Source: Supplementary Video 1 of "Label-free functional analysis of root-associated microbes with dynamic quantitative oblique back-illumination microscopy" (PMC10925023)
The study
The authors use a label-free quantitative phase method (qOBM) and its dynamic version (DqOBM) to image nitrogen-fixing bacteria in culture and in Arabidopsis thaliana roots.

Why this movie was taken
It is the control, a wild-type (Columbia) seedling without added bacteria, imaged in the elongation zone of the uncut primary root. Nothing is stained. Right: time-lapse of qOBM phase images (grey), whose contrast comes from refractive index, related to dry mass; it is a midsagittal optical section, and the paper identifies endodermal cells encasing the central vasculature (xylem and phloem). Left: the DqOBM map of the same field, a single image computed from the whole recording, coloured from blue (low activity) to red (high activity) by how phase fluctuates over time (about 0.1-4 Hz). The methods give 600 images at 8 Hz (75 s) per recording; playback is 30 frames per second. No clock is printed, and whether the file holds the full recording is unsure. Scale bar 100 µm.

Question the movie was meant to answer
What movement or phase fluctuation, if any, is there in a root without added bacteria, and where?

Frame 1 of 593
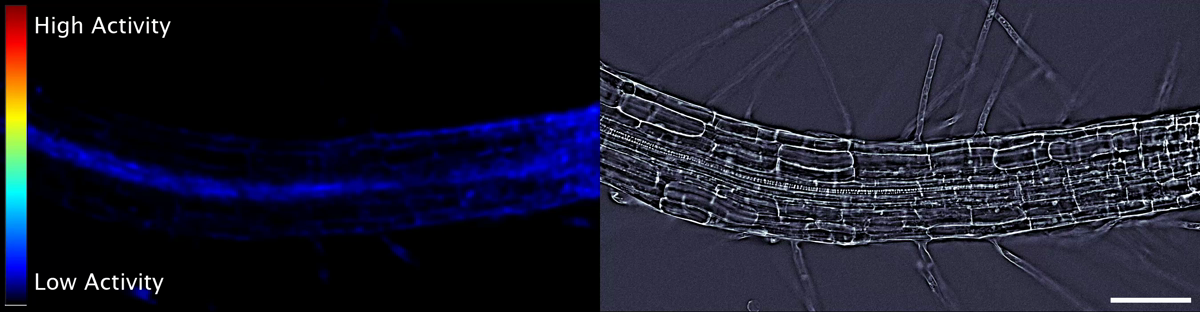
The root is a set of nested cell files: epidermis bearing hairs, cortex, then endodermis around the central vasculature. Cells made at the tip elongate as water enters their growing vacuoles and their walls yield, then differentiate. This field captures that gradient. Cells at one end are short and closely packed, while toward the other they are several times longer, root hairs have emerged, and a central strand shows the regularly banded wall thickenings typical of protoxylem. The tip therefore probably lies beyond the short-celled end, and the field reaches from elongating into differentiating tissue.

With no bacteria added, the recording asks how much the plant's own contents move. In living root cells generally, actin and myosin carry organelles through the cytoplasm, which would make local refractive index fluctuate within seconds.

This one phase frame shows intact, ordered walls and fine internal texture but cannot show motion. The activity map, which sums up the whole recording, is at the low end throughout, strongest along the vascular strand and across the younger end, and faint in most of the older outer tissue. Narrow, cytoplasm-rich cells probably fluctuate more than cells filled by vacuole, and mature xylem, normally dead, is an unlikely source itself. Slight jitter of high-contrast walls could also contribute.

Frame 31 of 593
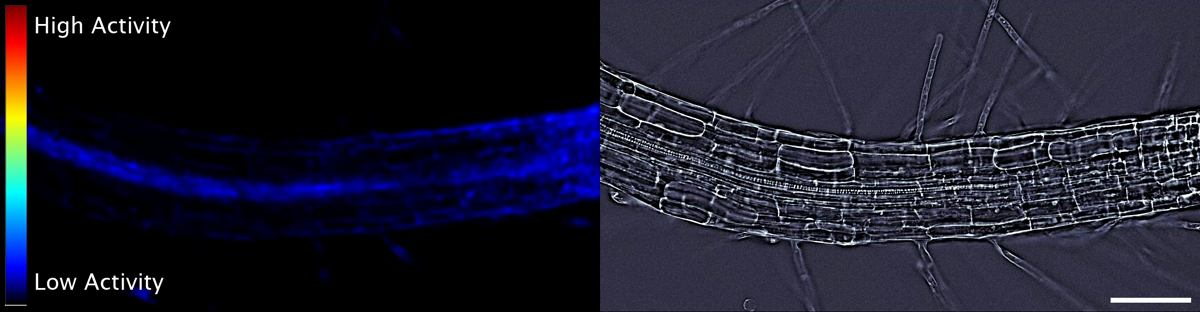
The narrow cells of the vascular strand are already carrying material lengthwise over this interval, about 4 s if each movie frame is one 8 Hz image. In files beside the banded xylem, small granules near the limit of resolution run along the root while walls, cell files and hairs hold their positions. One covers about 14 µm toward the older end at roughly 4 µm/s, and another about 10 µm toward the younger end at about 3 µm/s. They are faint against the fixed walls, so only their displacement reveals them.

Such runs probably are organelles carried along actin by myosin; in flowering plants generally, organelle traffic reaches 4-5 µm/s (PMC5972647). Granules this small could be mitochondria, plastids or vesicle clusters, and nothing here is stained to tell.

The short young cells and the hairs show no comparable runs. Outside the root, a ring-shaped body in the medium beside the older part drifts toward the older end at about 1 µm/s. Growth of a few micrometres per minute would add only a fraction of a micrometre in this time.

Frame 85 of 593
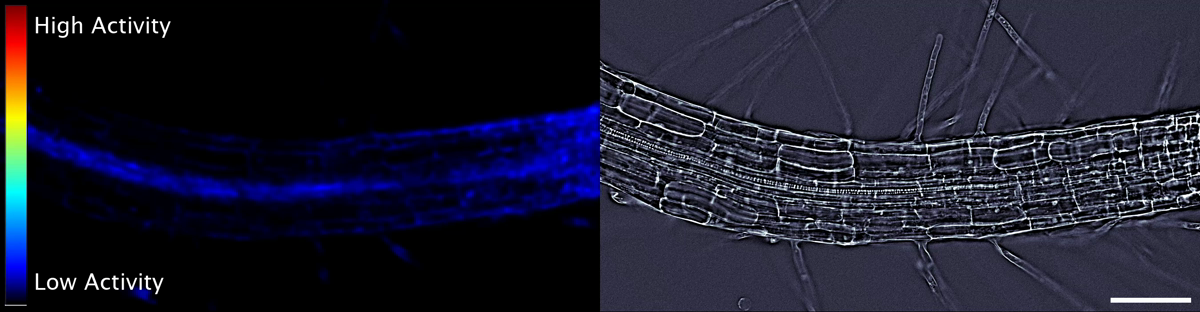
Traffic in the vascular strand continues over about 7 s more (if each movie frame is one 8 Hz image). A granule beside the xylem covers about 31 µm toward the older end in 5.5 s, close to 6 µm/s, and another covers about 23 µm at 3.3 µm/s. In Nicotiana, Golgi, mitochondria and peroxisomes average 0.6-1.5 µm/s while the myosin-receptor compartment averages about 3 µm/s (PMC4591342), so the faster runs here fit active transport on actin better than thermal jostling.

The tissue itself stays put. Epidermal and cortical walls, the banded xylem and the root hairs hold their positions, and hairs growing at the 1-2 µm per minute typical of Arabidopsis would gain too little to detect.

This steadiness also weakens one explanation I raised earlier. If the whole root were jittering, its sharpest walls should register wherever they lie, yet the older cortical cells, whose walls are among the crispest here, remain faint in the activity map. The strand's activity therefore has a visible source, the granules moving within it. The weak activity across the short young cells does not yet have one.

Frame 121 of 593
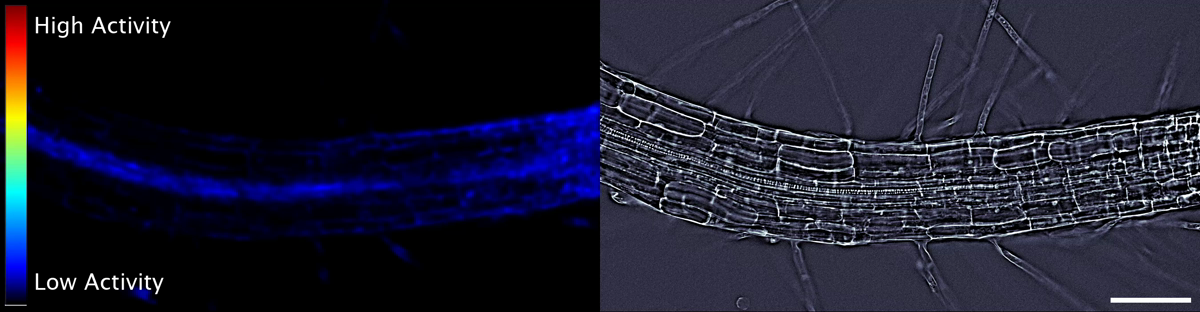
Granules in the vascular strand now move in opposite directions side by side over about 4.5 s more (if each movie frame is one 8 Hz image). Near the older end, within nearly the same file beside the xylem, one travels toward the younger end at about 3 µm/s while another moves toward the older end at a similar speed.

Opposed movement in so narrow a space argues against flowing sap as the carrier. Bulk flow in a xylem vessel or sieve tube would sweep everything one way. Separate actin bundles of opposite polarity, or cytoplasm circulating around a vacuole, would allow both directions within one living cell, so that is the likelier arrangement. Two overlapping cells at slightly different depths could give the same picture.

The short young cells keep their walls in register and the nearby hairs stay in place. Their grains brighten, dim and shift slightly without long runs, so whatever fluctuates there leaves the cells' architecture unchanged.

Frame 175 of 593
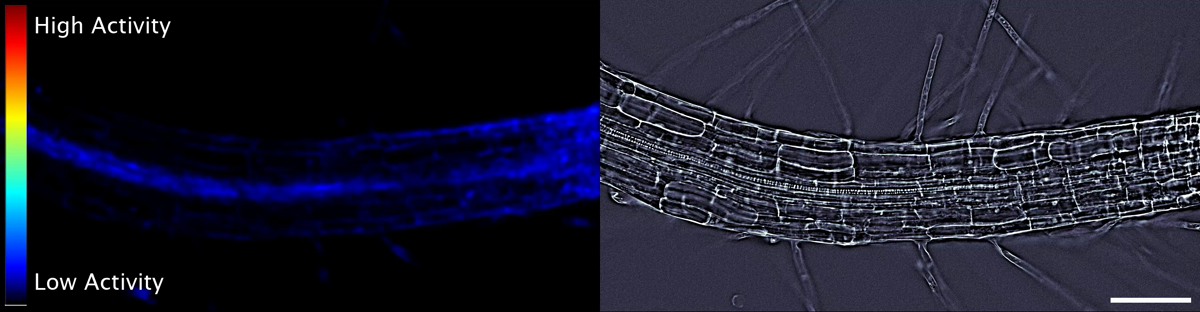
The vascular strand keeps trafficking for roughly 7 s more (if each movie frame is one 8 Hz image), including a granule that travels about 14 µm toward the older end at 2.5 µm/s. Young cortical and epidermal walls stay in register.

The root hairs behave differently. In living Arabidopsis hairs generally, myosin-driven streaming carries organelles along the shank within seconds. Here the hair beside the young cells keeps a dense inner streak in the same place, with no traffic I can follow, and most hairs are nearly dark in the activity map, apart from patches on a few. Many lie out of focus, so their streaming could be blurred away, whereas the strand's granules lie close to the focal plane. Low mapped activity in a hair therefore probably does not mean still cytoplasm, and it says little about whether these cells are streaming.

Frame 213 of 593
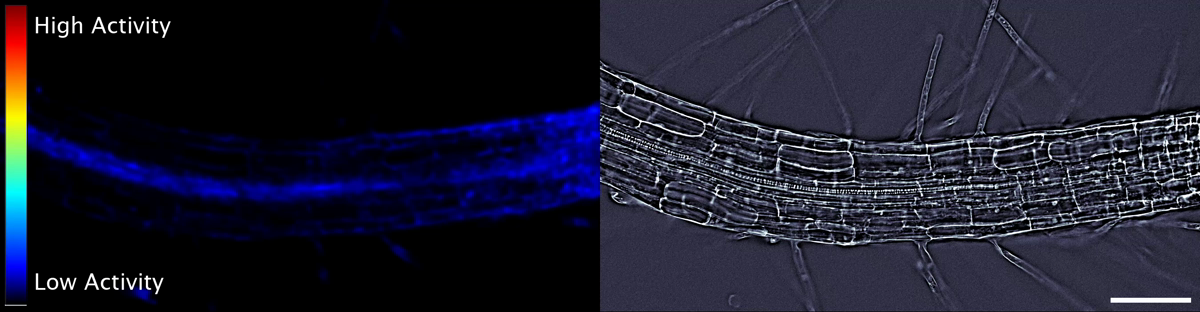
Granules keep running beside the xylem over nearly 5 s more (if each movie frame is one 8 Hz image), one of them about 13 µm toward the younger end at 3.3 µm/s. The young cells keep their walls, and the neighbouring hair's dense streak stays in place.

The xylem bands offer a useful test, because their regular spacing would make lengthwise sliding easy to notice, and they hold their positions while granules pass alongside. The strand's activity therefore comes from contents moving within stationary walls. Sap flowing through xylem is a weak candidate: uniform fluid carries almost no refractive-index contrast, and flow would not account for granules travelling both ways. Organelles in the narrow living cells beside the xylem, such as phloem companion cells, procambium or pericycle, are the more likely source, though without markers I cannot say which of these cells they are in.

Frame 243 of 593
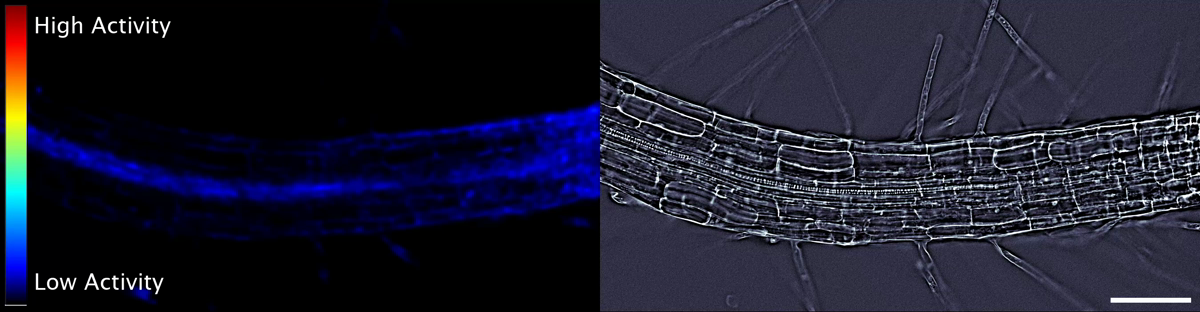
The root is moving its contents without measurably elongating over nearly 4 s more (if each movie frame is one 8 Hz image). In the strand, granules travel about 10 µm both toward the older end and toward the younger end at nearly 3 µm/s.

About 30 s have now passed since the start. An Arabidopsis elongation zone can expand by 24-45% per hour at its peak (PMC10671601), which over half a millimetre of tissue would add one to two micrometres in that time. The walls of the short-celled and older ends have instead kept their lengthwise separation to about 0.1 µm. The younger end has only shifted sideways, by about 0.3 µm, as if the root were bending or settling very slightly.

My first note was therefore too quick to treat short length as a sign of active elongation. A hair also appears to arise beside these short cells, and in Arabidopsis generally hairs emerge as epidermal cells finish elongating. This tissue may be past elongation, or mounting may have slowed its growth. The activity mapped there probably reflects cell contents and slight tissue motion more than expansion.

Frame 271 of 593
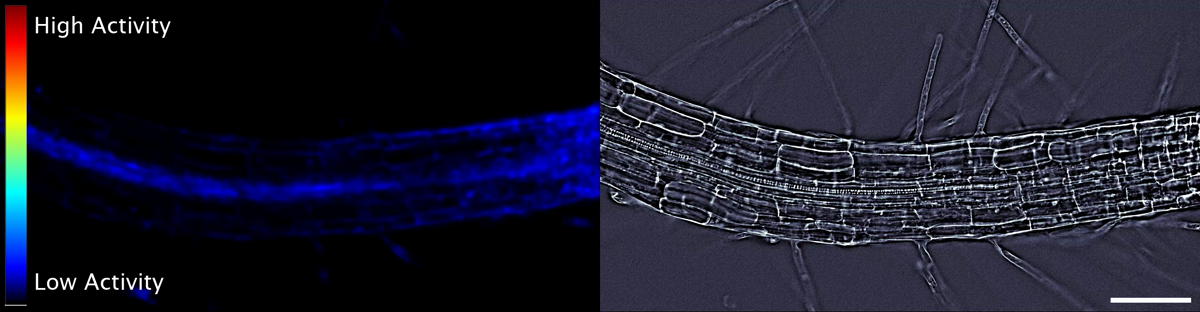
Two modes of movement show within the root over about 3.5 s (if each movie frame is one 8 Hz image). In the older part of the strand, granules run steadily, one toward the older end and another toward the younger end, both at about 2 µm/s. In the stele between the short cells, grains mostly wander back and forth over a few micrometres without getting anywhere.

The short cells keep their shapes and cross walls, as expected of walls held taut by steady turgor, and the nearby hair's dense streak does not travel.

In plant cells generally, organelles alternate directed runs on actin with wobbling in place, alongside thermal jostling. Short cells crowded with cytoplasm offer little length for a run, which would favour the second mode. Such motion has no net direction, yet it changes local dry mass repeatedly and so can feed an activity map that sums fluctuations over the recording. These frames cannot separate active from thermal wobble.

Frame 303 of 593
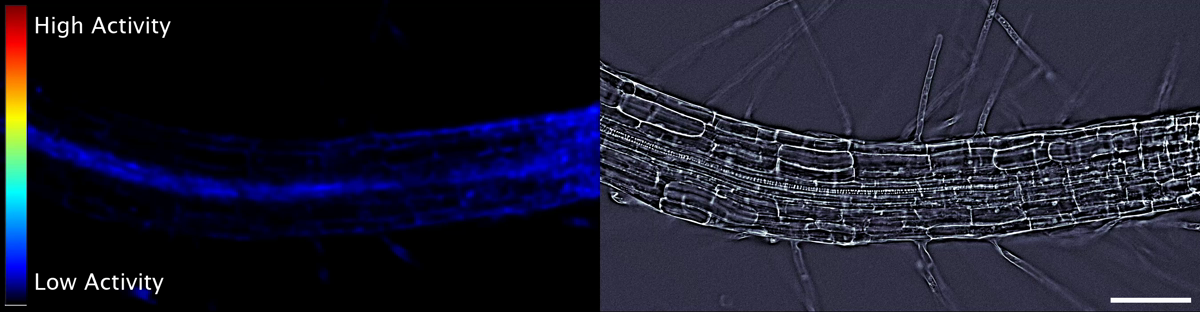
Granules in the vascular strand keep moving for another 4 s (if each movie frame is one 8 Hz image), one toward the older end and another toward the younger end at just under 2 µm/s. The short cells keep their walls in register, and the neighbouring hair's dense streak stays in place.

A larger outer cell with a rounded end, beside the short cells, shows no such movement. Pale bands cross its interior and hold the same positions throughout. In living plant cells generally, cytoplasmic strands crossing the vacuole can shift, branch or merge within seconds to minutes as actin and myosin remodel them. Bands this steady could be stable strands, but are perhaps more likely walls of cells just above or below the focal plane, showing through faintly. If so, they say nothing about cytoplasmic motion.

The same overlap matters for the activity map: its signal in this crowded tissue may include some from neighbouring depths, so I would not assign it to individual cells.

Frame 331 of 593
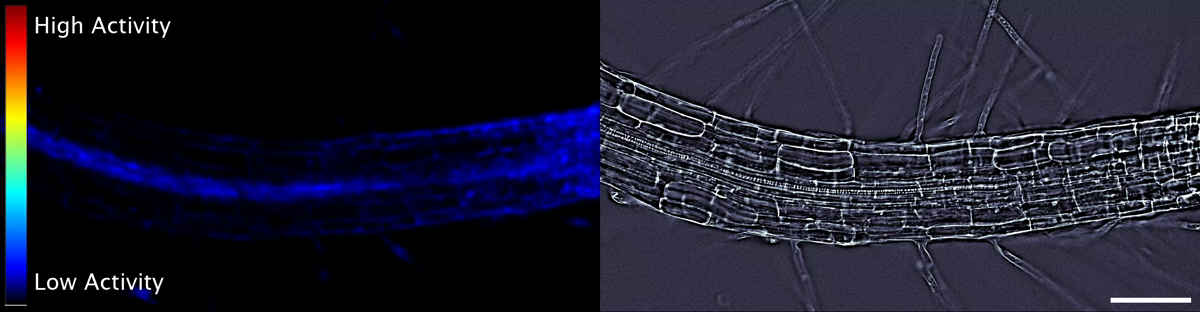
Movement continues both inside and outside the root over 3.5 s (if each movie frame is one 8 Hz image). In the strand a granule travels toward the older end at about 2 µm/s, while the short cells keep their walls and the neighbouring hair's dense streak stays put.

The medium bears more directly on what this control is for. The ring-shaped body beside the older part of the root, about 15 µm across, is still drifting toward the older end. It has covered roughly 35 µm since the start, a little under 1 µm/s, and is fading as if leaving the focal plane. Its steady path and size fit a particle or detached cell carried by slow flow. Swimming bacteria generally cover tens of micrometres per second, and nothing crosses between the hairs like that. The activity map is almost black outside the root, apart from a patch where the ring was in focus and a few on hairs.

That fits a root surface without an abundant motile population, although single cells could be too small to see at this scale, and attached ones would hardly move. The activity in the vascular strand is therefore probably the plant's own baseline, against which roots with added bacteria can be compared.

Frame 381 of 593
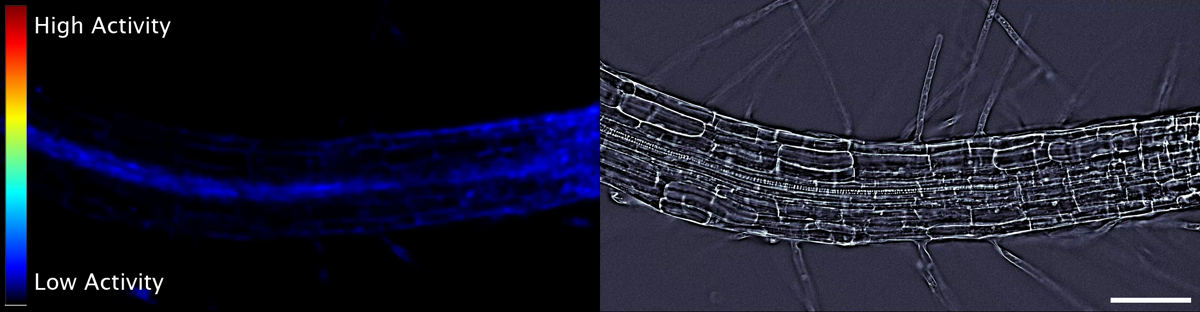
The strand at the older end carries opposed traffic again over about 6 s (if each movie frame is one 8 Hz image): one granule moves about 11 µm toward the younger end at 3.6 µm/s, and another about 9 µm toward the older end at 2.9 µm/s. The large outer cells alongside keep their walls and pale inner streaks in place, and the xylem bands do not slide.

The map shows the same division, with an active vascular strand beside nearly dark outer cells. In Arabidopsis generally, older cortical and epidermal cells hold a large vacuole with only a thin layer of cytoplasm, whereas phloem companion cells and pericycle stay narrow and cytoplasm-rich. Many granules crowded into narrow cells would make refractive index fluctuate at every point along the strand, which probably accounts for the contrast.

The strand's signal weakens toward the younger end, roughly where the xylem bands also fade from view. The stele probably leaves the focal plane there, taking its moving contents out of view with it.

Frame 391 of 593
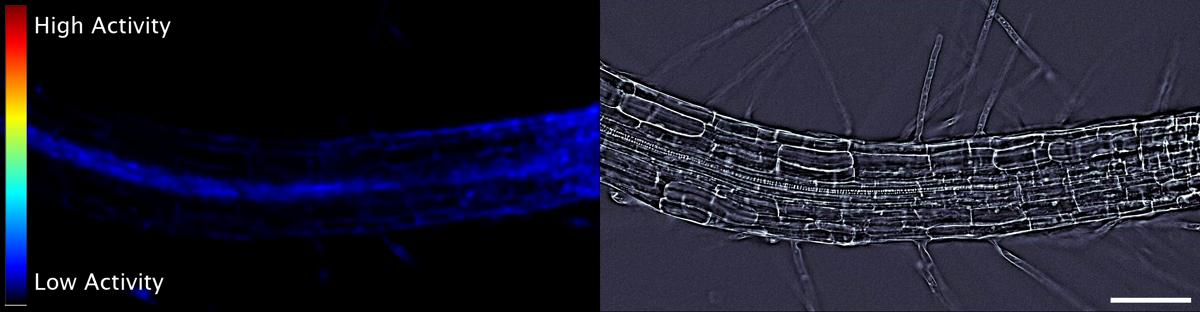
The strand's granules keep moving through just over 1 s more (if each movie frame is one 8 Hz image), two of them toward the older end at about 1.3 µm/s, while one hair nearby makes an informative contrast. This hair, on the older side of the short cells, lies in sharp focus and holds a row of rounded compartments separated by thin cross-bands. None of them slides, merges or changes spacing, and the hair is essentially dark in the activity map for the whole recording.

At frame 175 I suggested that defocus could hide streaming in the hairs, but it cannot readily explain the quiet in this one. In healthy Arabidopsis hairs generally, a long central vacuole fills the shank while cytoplasm streams around it. Fixed compartments could instead mean a subdivided vacuole or foamy cytoplasm in a hair that is stressed, ageing or dead, though this is a guess without a viability marker. Organelles too small or faint to resolve could also still be moving. One hair's quiet does not speak for the root's inner cells, which are visibly active.

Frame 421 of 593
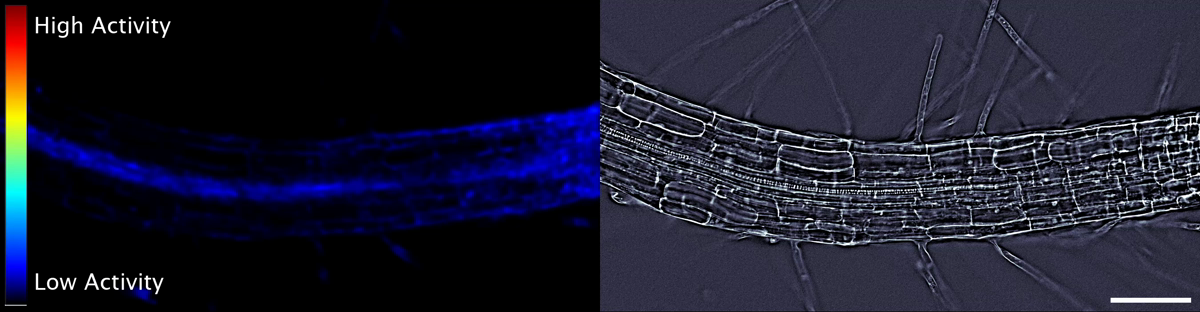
Slow traffic persists in the strand for nearly 4 s more (if each movie frame is one 8 Hz image), with a granule close to the xylem finishing a run toward the older end at about 1.4 µm/s. The compartmented hair keeps its cross-bands and tip in place, the cortical walls beneath it do not shift, and the xylem bands stay in register.

The hair's tip adds one qualification to my last note. Its rounded end looks evenly filled, without the cross-bands of the shank. In growing Arabidopsis hairs generally, the apex holds vesicle-rich cytoplasm while the vacuole lies farther back, so this could be a remaining cytoplasmic cap, though a dying hair might look similar at this resolution. Tip growth at the usual 1-2 µm per minute would add only about 0.1 µm here, so the fixed tip cannot tell a growing hair from an arrested one. Stress or death therefore remains only one possible reading of its fixed compartments and low mapped activity.

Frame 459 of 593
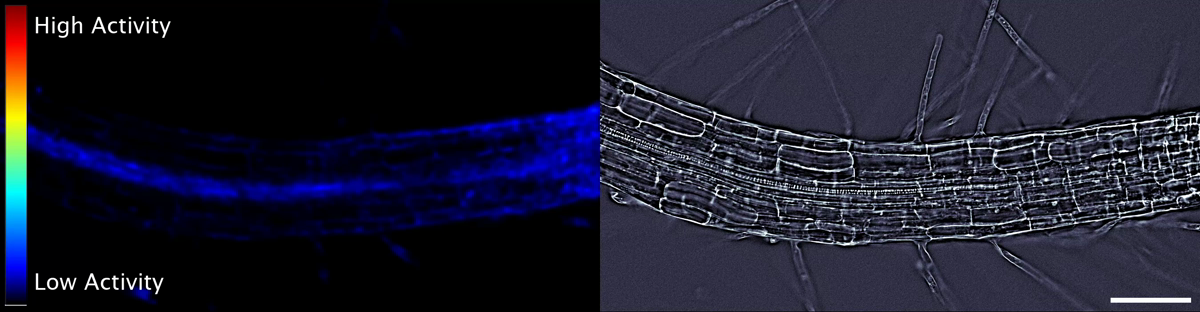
The older end of the strand starts one of its longest runs during nearly 5 s more (if each movie frame is one 8 Hz image). A granule beside the xylem sets off toward the older end at close to 3 µm/s, and a second covers about 9 µm the same way at 3.7 µm/s. The compartmented hair keeps its cross-bands, and neither the cortical walls nor the xylem bands beneath it shift.

An outer cell near the base of the next hair toward the younger end holds a compact, rounded body about 5 µm across, dense enough to stand out from the cell's darker interior. It stays in place. Its size and contrast would fit a small nucleus or a prominent nucleolus, though a plastid cluster or a wall junction seen end-on could look similar without a stain. In plant cells generally, actin and myosin can move nuclei, but usually over minutes, so a fixed nucleus here would not mean an inactive cell. No smaller granule can be followed around it, in contrast to the strand.

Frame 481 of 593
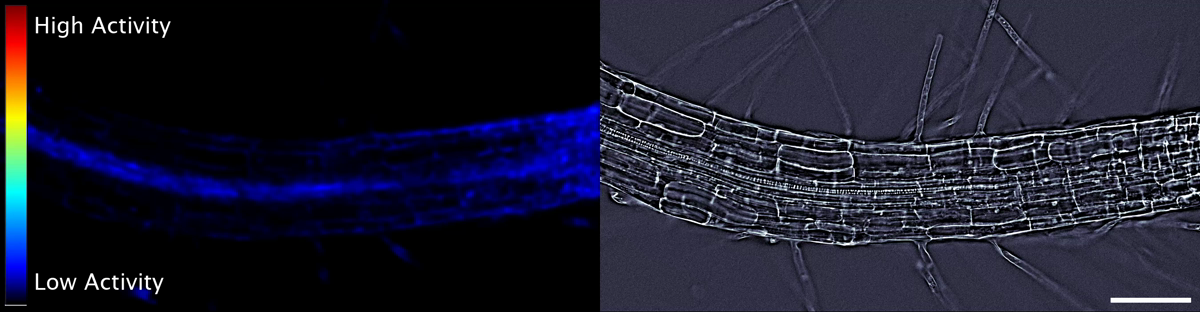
The strand's long run continues toward the older end over nearly 3 s more (if each movie frame is one 8 Hz image), joined by another granule that covers about 9 µm the same way at 3.5 µm/s. The compartmented hair keeps its cross-bands and the xylem bands stay in register. Small bright points inside the hair vary only as much as flicker does, without travelling.

That hair is not unique. The next hair toward the younger end also has a beaded interior near its base, where it is sharpest, and that pattern is equally fixed. At frame 391 I raised stress, ageing or death for the one hair; a similar texture in a second makes a cause peculiar to that hair less likely. Both hairs could share a stress, perhaps from mounting, or simply hold subdivided vacuoles and dense cytoplasm, as living hairs can. Without a viability marker I cannot choose. Cytoplasm moving in a thin layer around such compartments could still escape this view, so the hairs' low mapped activity shows little detectable fluctuation but does not establish that they are inactive.

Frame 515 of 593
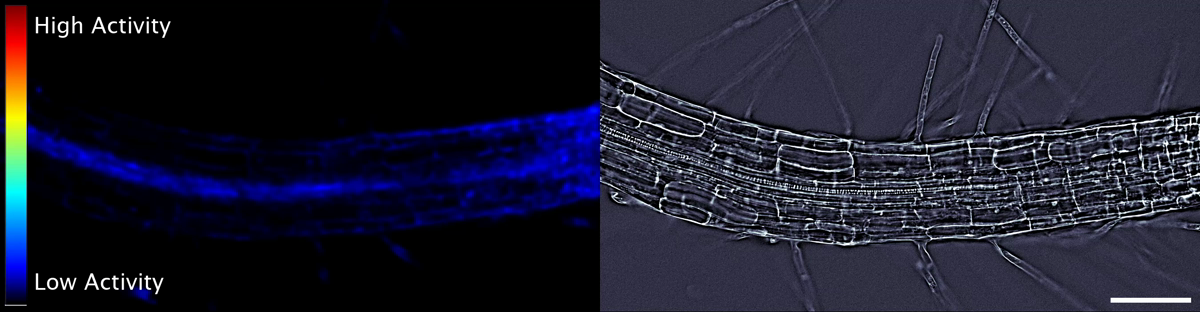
Granules keep moving along the strand toward the older end for just over 4 s more (if each movie frame is one 8 Hz image), one of them about 9 µm at roughly 2 µm/s. The outer cells keep their walls and pale inner streaks, and the nearby xylem bands neither slide nor change spacing.

The width of the vascular signal fits this traffic. The banded xylem file is under 10 µm across, whereas the active strand is about 20-25 µm wide, closer to several files in the stele. Along the middle of the field, fluctuation is stronger in the files beside the bands than on the bands themselves, although the bands are at least as contrasted. Movement or noise confined to sharp edges would have given the opposite. Living neighbours such as phloem companion cells, procambium or pericycle are therefore the probable source, with their organelles doing the moving. Spatial smoothing in the computed map, or light from other depths, may still broaden the signal somewhat, and without markers the cell types are inferred from position alone.

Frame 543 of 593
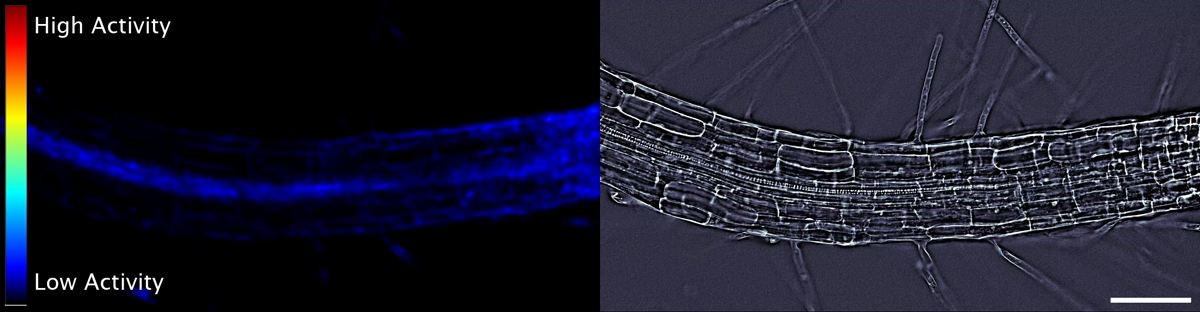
Traffic in the strand goes both ways again over 3.5 s (if each movie frame is one 8 Hz image), with granules moving toward the older and the younger end at about 1.5 µm/s. The short cells keep their cross walls in register, and the neighbouring hair's dense streak stays in place.

The activity map adds a developmental clue, though an ambiguous one: signal in the outer cell files rises toward the younger end, while at the older end it is largely confined to the stele. In Arabidopsis roots generally, outer cells lose cytoplasmic density progressively as their vacuoles enlarge, so such a gradient would fit fewer organelles fluctuating per unit area with age.

The root itself offers a competing cause. Its younger end has shifted sideways by about 0.7 µm since the start, its older end hardly at all, as in a slight bend. The outer files' fast fluctuation rises only modestly toward the younger end, whereas slow change at wall edges rises steeply, as the map does. Slight tissue motion probably contributes much of the gradient in the outer files. It does not explain the strand, where granules move within stationary walls.

